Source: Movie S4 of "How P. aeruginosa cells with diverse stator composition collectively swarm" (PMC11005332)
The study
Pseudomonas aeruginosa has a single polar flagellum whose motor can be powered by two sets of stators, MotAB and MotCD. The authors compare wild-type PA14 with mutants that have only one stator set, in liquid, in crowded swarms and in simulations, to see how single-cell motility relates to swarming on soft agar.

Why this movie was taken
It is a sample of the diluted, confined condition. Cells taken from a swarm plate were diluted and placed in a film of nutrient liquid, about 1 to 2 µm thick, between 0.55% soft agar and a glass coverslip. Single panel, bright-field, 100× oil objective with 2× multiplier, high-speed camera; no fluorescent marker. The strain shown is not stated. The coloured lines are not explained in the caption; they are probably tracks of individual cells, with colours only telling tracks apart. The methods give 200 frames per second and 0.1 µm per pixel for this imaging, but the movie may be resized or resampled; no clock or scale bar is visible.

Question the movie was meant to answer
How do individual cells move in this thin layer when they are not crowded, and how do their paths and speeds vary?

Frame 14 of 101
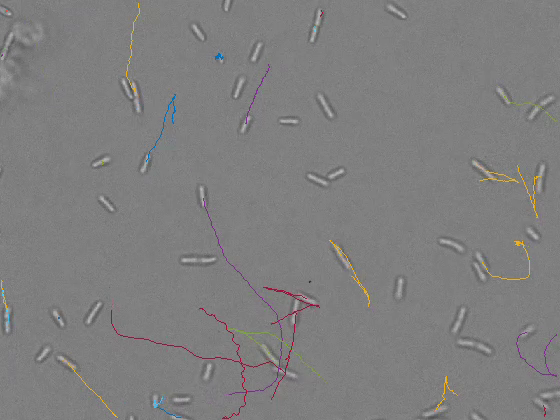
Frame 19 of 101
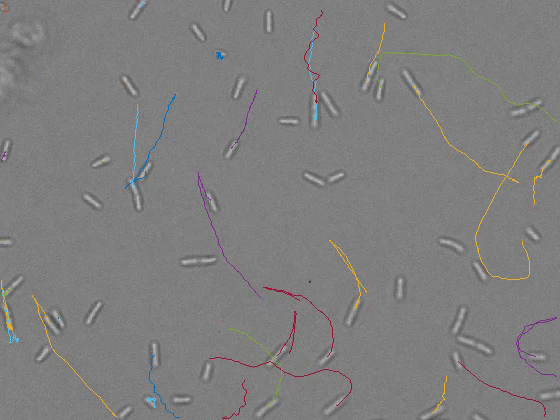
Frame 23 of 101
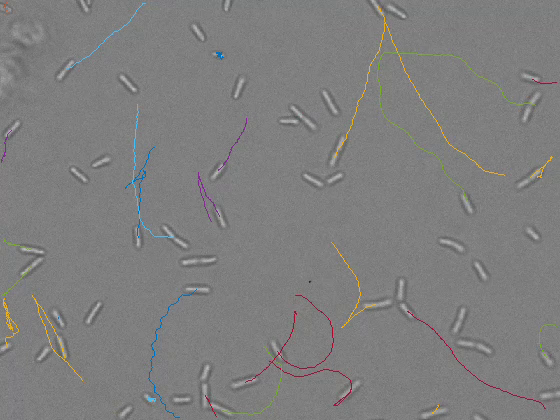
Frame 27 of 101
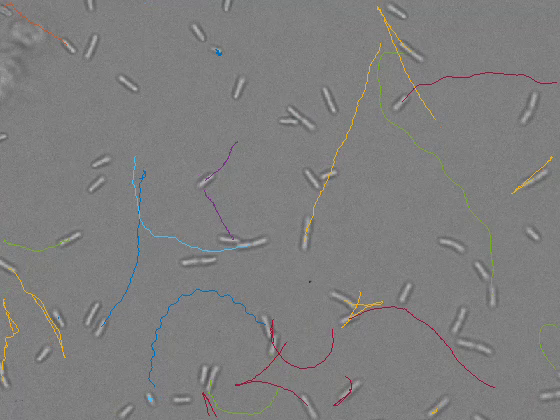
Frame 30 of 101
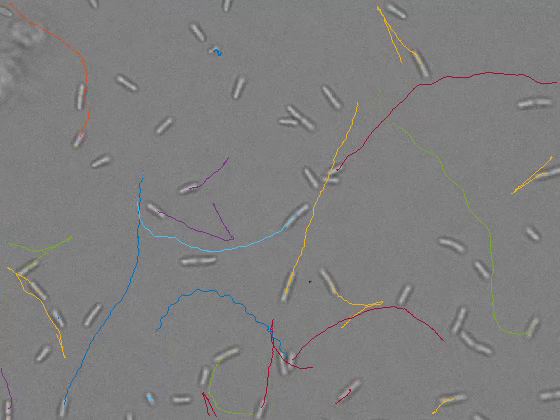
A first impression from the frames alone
Wobbling arcs seen at three times may be one cell circling steadily, until contact with an idle pair straightens its path. Seen: a strongly wobbling track heads right and then out of the field around frames 3-14. A similar one enters nearby around frame 18, arcs up, right and down, and leaves by about frame 35. A third enters around frame 43, heads right near frame 50, down near 55 and left near 62. All bend in the same sense (clockwise on screen), with similar wobble and curvature, and headings recur about every 22-24 frames. Speed times that interval roughly matches the circumference of the visible arc. After the swimmer rounds the end of an idle pair (about frames 71-81), it keeps its wobble but runs nearly straight until about frame 95. Established: a nearby wall bends flagellated swimmers into circles. Inference: the arcs may be one long-lived circler, with contact changing its distance from a wall, so curvature is lost while wobble is kept. Identity across the off-field gaps is not proven.

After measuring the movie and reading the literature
A wobbling circling cell that straightens in steps
One bacterium that wobbles as it swims probably looped the same way for about six seconds, but its bending came and went, and about half or more of it was lost before the cell touched the idle pair said to straighten it.

Two tests that the causal claim needs could not be run: measuring the cell's height in the film, and comparing many contacts. What follows describes one swimmer; its causes are inferred.

A Pseudomonas cell that rolls off-centre leaves a zigzag path, and near a wall its counter-rotating body and flagellum bend that path. The first reader saw three zigzag arcs and proposed one cell circling steadily until an idle pair straightened it. The arcs are real, but the circling is not steady and the credit to the pair is not established.

Trails last 1 s, giving about 10 frames per second and about 21-26 µm/s, ordinary for this film. All 3 arcs bend clockwise with radii of 9-14 µm. Their zigzag is dense; 11 of 12 other trails are sparser. The first off-field gap nearly closes: part of a cell shows at the lower edge in frames 12-14. The second is real at frames 36-38, though a clockwise arc at the measured speed bridges it. I put one cell for all arcs at 85%.

Turning comes and goes. Between frames 43 and 48 the cell ran straight or slightly anticlockwise, after brushing an idle cell at frames 41-43. It then met another pair and turned at -0.93 ± 0.06 deg/px. From frame 61 to 67 body headings show no net clockwise turn, with no body within 2 µm, well before contact at frames 70-71.

The evidence is mixed. A circle fit to frames 62-70 still gives -0.44 ± 0.18, so curvature had fallen by about half, not vanished; a linear heading fit gives -0.22. After contact it was +0.13 ± 0.03, with a zigzag roughly 60% as large. Two of three straight stretches follow contact with idle cells, which favours the first reader. But only 2 of 4 contacts with a usable path afterwards were followed by straight motion, and one straight stretch began without contact. A brief back-step at frames 75-78 is a further confounder.

My preferred reading, at 60%, is wall-induced circling that varies with height or tilt, with contacts and reversals adding to it. The paper plots only speed for this condition, and figures S5 and S6 add no paths. The nearest known result is E. coli losing chirality after scattering from obstacles; P. aeruginosa near glass mixes circular and linear sections. What would be new is one unproven case with a cell pair as obstacle. No other movie of the paper tests it.

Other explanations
1. Idle-pair contact removed the curvature (first reader). For: -0.44 ± 0.18 before against +0.13 ± 0.03 after; wobble rms falls; 2 of 3 straight stretches follow contact with idle cells; known on average in E. coli (PMC6739365). Against: no net turning at f61-67 with no body within 2 µm; 2 of 4 contacts were followed by arcs. 20% as main cause, 40% as contributor.

2. Reversal, not touch. For: back-step at f75-78; P. aeruginosa tracks near surfaces mix clockwise, anticlockwise and linear sections (PMC5155295). Against: a forward-back-forward sequence should restore the original sense; curvature was already low at f61-67. 25% as contributor.

3. Different cells. For: f36-38 unseen; 1 of 12 other trails wobbles as densely; body length is a weak match. Against: edge bridge in gap 1; matching wobble and turn sense. 15% for the third arc, under 5% for the second.

4. Neighbours, not walls, make the bends. For: sharp turns at f41-43 and f50-52 have gaps of 0.2-2.5 µm. Against: bends continue at f53-60 with gaps of 3-9 µm. 40% as contributor.

5. Drawing artefact. Against: body axes swing in unmarked pixels. For: the line is 1-2 px wide, so the wobble fall (1.0 to 0.6 px) is below a pixel. Under 5% for arcs; 25% for the wobble fall.

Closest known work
Nearest: PMC6739365 (opened). E. coli circling near glass in a quasi-2D chamber; after forward scattering at micro-obstacles mean angular speed drops from 0.81 to 0.62 rad/s, attributed to greater distance from the near surface, recovering in 0.93 s. Same: circler, obstacle, lower curvature. Differs: averages of at least 100 events, peritrichous cells, fixed obstacles. Left as new: only a single possible P. aeruginosa case with an idle cell pair as the obstacle and a smaller wobble, cause untested.

PMC5155295 (opened): P. aeruginosa near glass and host cells; clockwise, anticlockwise and linear sections; cites a mean circle radius of about 14.6 µm (Conrad 2011, not opened). Same organism, similar radius; no agar-glass film or cell contact.

PMC3909247 (opened): P. aeruginosa switches swimming pattern within single 3D tracks in bulk; no thin film.

PMC13584743 (opened): review; side-to-side wobbling and near-surface switching.

PMC6336149 (opening only): model circle swimmers following obstacles.

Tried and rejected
Tracing over unions of frames failed where trails share hues; replaced by single-frame traces. Threshold body tracking mismatched some frames (28, 60 and several of 79-88; 72, 78, 80); those values were not used. Circle fits with errors above 1 deg/px were discarded: f62-68 (-1.01 ± 1.89) and f78-87 (-0.29 ± 1.27); neither supports nor refutes either reading. Gap measurement found no body at f18, and its gaps at f54-56 and f60 may include own fragments or a dim body. Body length is a weak fingerprint: about a quarter of detected bodies are similar. Frame differences peak about every 20 frames, read as keyframes; no splice was seen. My first draft said most of the curvature loss precedes contact and that f43-48 involved no idle cell; the first depends on the fit and the second ignored contact at f41-43, so both were narrowed.

